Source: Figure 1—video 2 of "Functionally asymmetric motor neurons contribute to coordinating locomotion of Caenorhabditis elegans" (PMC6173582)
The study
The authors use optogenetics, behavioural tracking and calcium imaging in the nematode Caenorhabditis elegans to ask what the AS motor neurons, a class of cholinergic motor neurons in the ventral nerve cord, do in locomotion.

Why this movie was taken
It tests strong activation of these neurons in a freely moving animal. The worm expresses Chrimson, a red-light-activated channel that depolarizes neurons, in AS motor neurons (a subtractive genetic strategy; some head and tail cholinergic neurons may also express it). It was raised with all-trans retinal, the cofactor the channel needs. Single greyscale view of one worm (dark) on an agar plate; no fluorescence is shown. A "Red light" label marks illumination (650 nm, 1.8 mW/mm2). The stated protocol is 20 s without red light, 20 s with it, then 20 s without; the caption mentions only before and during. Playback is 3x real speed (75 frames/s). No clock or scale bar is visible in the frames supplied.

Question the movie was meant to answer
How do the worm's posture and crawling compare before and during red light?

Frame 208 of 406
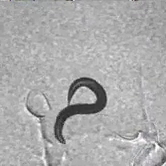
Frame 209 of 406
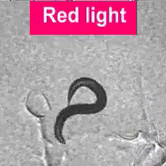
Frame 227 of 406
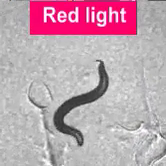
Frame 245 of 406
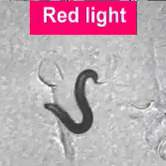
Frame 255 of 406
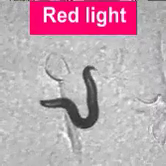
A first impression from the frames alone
The rear loop springs open sideways at light onset instead of travelling off the tail. Seen: at frame 220 the rear body still holds a deep loop. By frame 227 the loop is almost gone, the rear trunk has swept across the agar off its own track, and by frame 231 the rear half is nearly straight. After the first omega turn (frames 81-116), the comparable bend was lost while the trunk slid along its groove, over many more frames. Inference: the light seems to cancel posterior curvature in place rather than speed up the wave. Loss of contraction on the inner side (AS to VD inhibition of ventral muscle) would do this if the inner side is ventral; co-contraction of both sides would also straighten the body. If VD inhibition is the cause, the outer side is dorsal. The later lopsided bending toward the inner side would then be ventral, so AS dorsal drive could not explain both events simply. Some slip had begun before the brightening, which weakens the case.

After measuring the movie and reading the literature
Rear body loop uncoils fast at light onset
In one worm, at one light onset, a deep loop in the rear body uncoiled within about a second, faster than forward sliding explains and faster than an earlier turn, but it slipped sideways no more than that earlier turn did, and whether the light caused it is untested.

The causal claim cannot be tested here: there is one light onset in one worm, no no-retinal Chrimson movie, and the two other movies opened had no deep rear loop at onset (0 of 2). One planned comparison also came out against the first reader. They contrasted a sideways spring at light onset with an earlier omega turn that slid along its groove. Measured with the groove removed, the omega exit slipped just as much: up to 4.0 px on average over 13 frames, against 4.3 at onset. Sideways movement is therefore not special.

What survives is narrower. The label appears at frame 209 but the field brightens at 219. The rear loop, losing about 1.5 degrees of turn per frame, then went from -216 to +17 degrees in 13 frames. The body advanced about 18% of its length; sliding alone would leave -84 degrees, so about 100 degrees are unexplained. By the same method with groove-free outlines, onset windows gave a median of 76 and a maximum of 107 degrees, the omega exit a maximum of 40, and deep loops later in the light a maximum of 60. The loop's two ends lost curvature before its middle. The body shortened by 7% in the same frames, matching the paper's retinal-dependent response.

Against a light effect: the tail was already uncurling; the body had just come free of self-contact; an opposite bend was moving back; and the peak rate was only about 1.5 times that of the omega exit. The paper's average shows no clear initial straightening, its ChR2 example keeps a rear bend for about two seconds, and stimulating AS only in the posterior hardly shortens the body. I put a light-hastened collapse at about 0.55 and coincidence with an ordinary turn exit at about 0.4.

The proposed mechanism, AS exciting VD and relaxing ventral muscle, exists in this paper's calcium data, but applies only if the loop's inner side was ventral. No vulva is visible, and the later bending leans to the side of the lost loop, which the paper's dorsal bias would make dorsal. Two-sided contraction, or opposite responses in head and rear, are equally open.

The source reports shortening, deeper bends and undisrupted waves, not this event. Bend direction set by one-sided relaxation and phase-dependent straightening of the head are known. This is a real single event of modest interest; phase-sorted onsets with the vulva marked, with and without retinal, would decide it.

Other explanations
1. Ordinary turn exit coinciding with light, about 0.4. FOR: pre-existing uncurling; opposite bend (+77 deg) waiting in front; forward advance of 1.6-2.3 px/frame at the time; slip equal to the omega exit. AGAINST: residual turn 2-3 times that exit; break at the brightness step together with shortening. Only one pre-light deep turn could be compared.
2. Two-sided contraction or stiffening. FOR: shortening. AGAINST: none; a sub-case of the best explanation that this movie cannot separate from one-sided drive.
3. Rear switches to the opposite side while head and mid body do not (post +106, head -35, mid -79 in 232-260). FOR: the paper's example kymograph shows head dorsal, rear ventral in light. AGAINST: one animal each, different phases. Also a sub-case.
4. Artefact (codec, drift, segmentation), below 0.05: visible in raw frames and present with two segmentations.
5. Startle to red light: untestable in this movie; no-retinal groups show no change in mean length or bending.

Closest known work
Nearest, opened: PMC6173582 (source): AS activation shortens the body, excites dorsal and inhibits ventral muscle, biases bending. Left over here: one example of an existing deep rear loop lost at onset. PMC3614513 (opened): one-sided relaxation through DD neurons sets turn direction; different neurons, and turns are induced, not opened. PMC8560089 (opened): brief inhibition of head muscles straightens the head, outcome depends on phase; inhibition, and head only. PMC5780042 (title and opening only): optogenetic perturbation of motor rhythms.

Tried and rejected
Sideways slip as the distinguishing feature: rejected, equal in the first omega exit. A 'twelvefold' jump in rate: true only against the stalled frames just before light; against the omega exit it is about 1.5-fold. First segmentation of frames 84-117: rejected, it followed the groove; replaced in a check. Label as onset: rejected for the brightness step. Vulva on straightened averages: not found. ChR2 and ACR1 onsets as repeats: postures not comparable. Literature searches found no closer case.

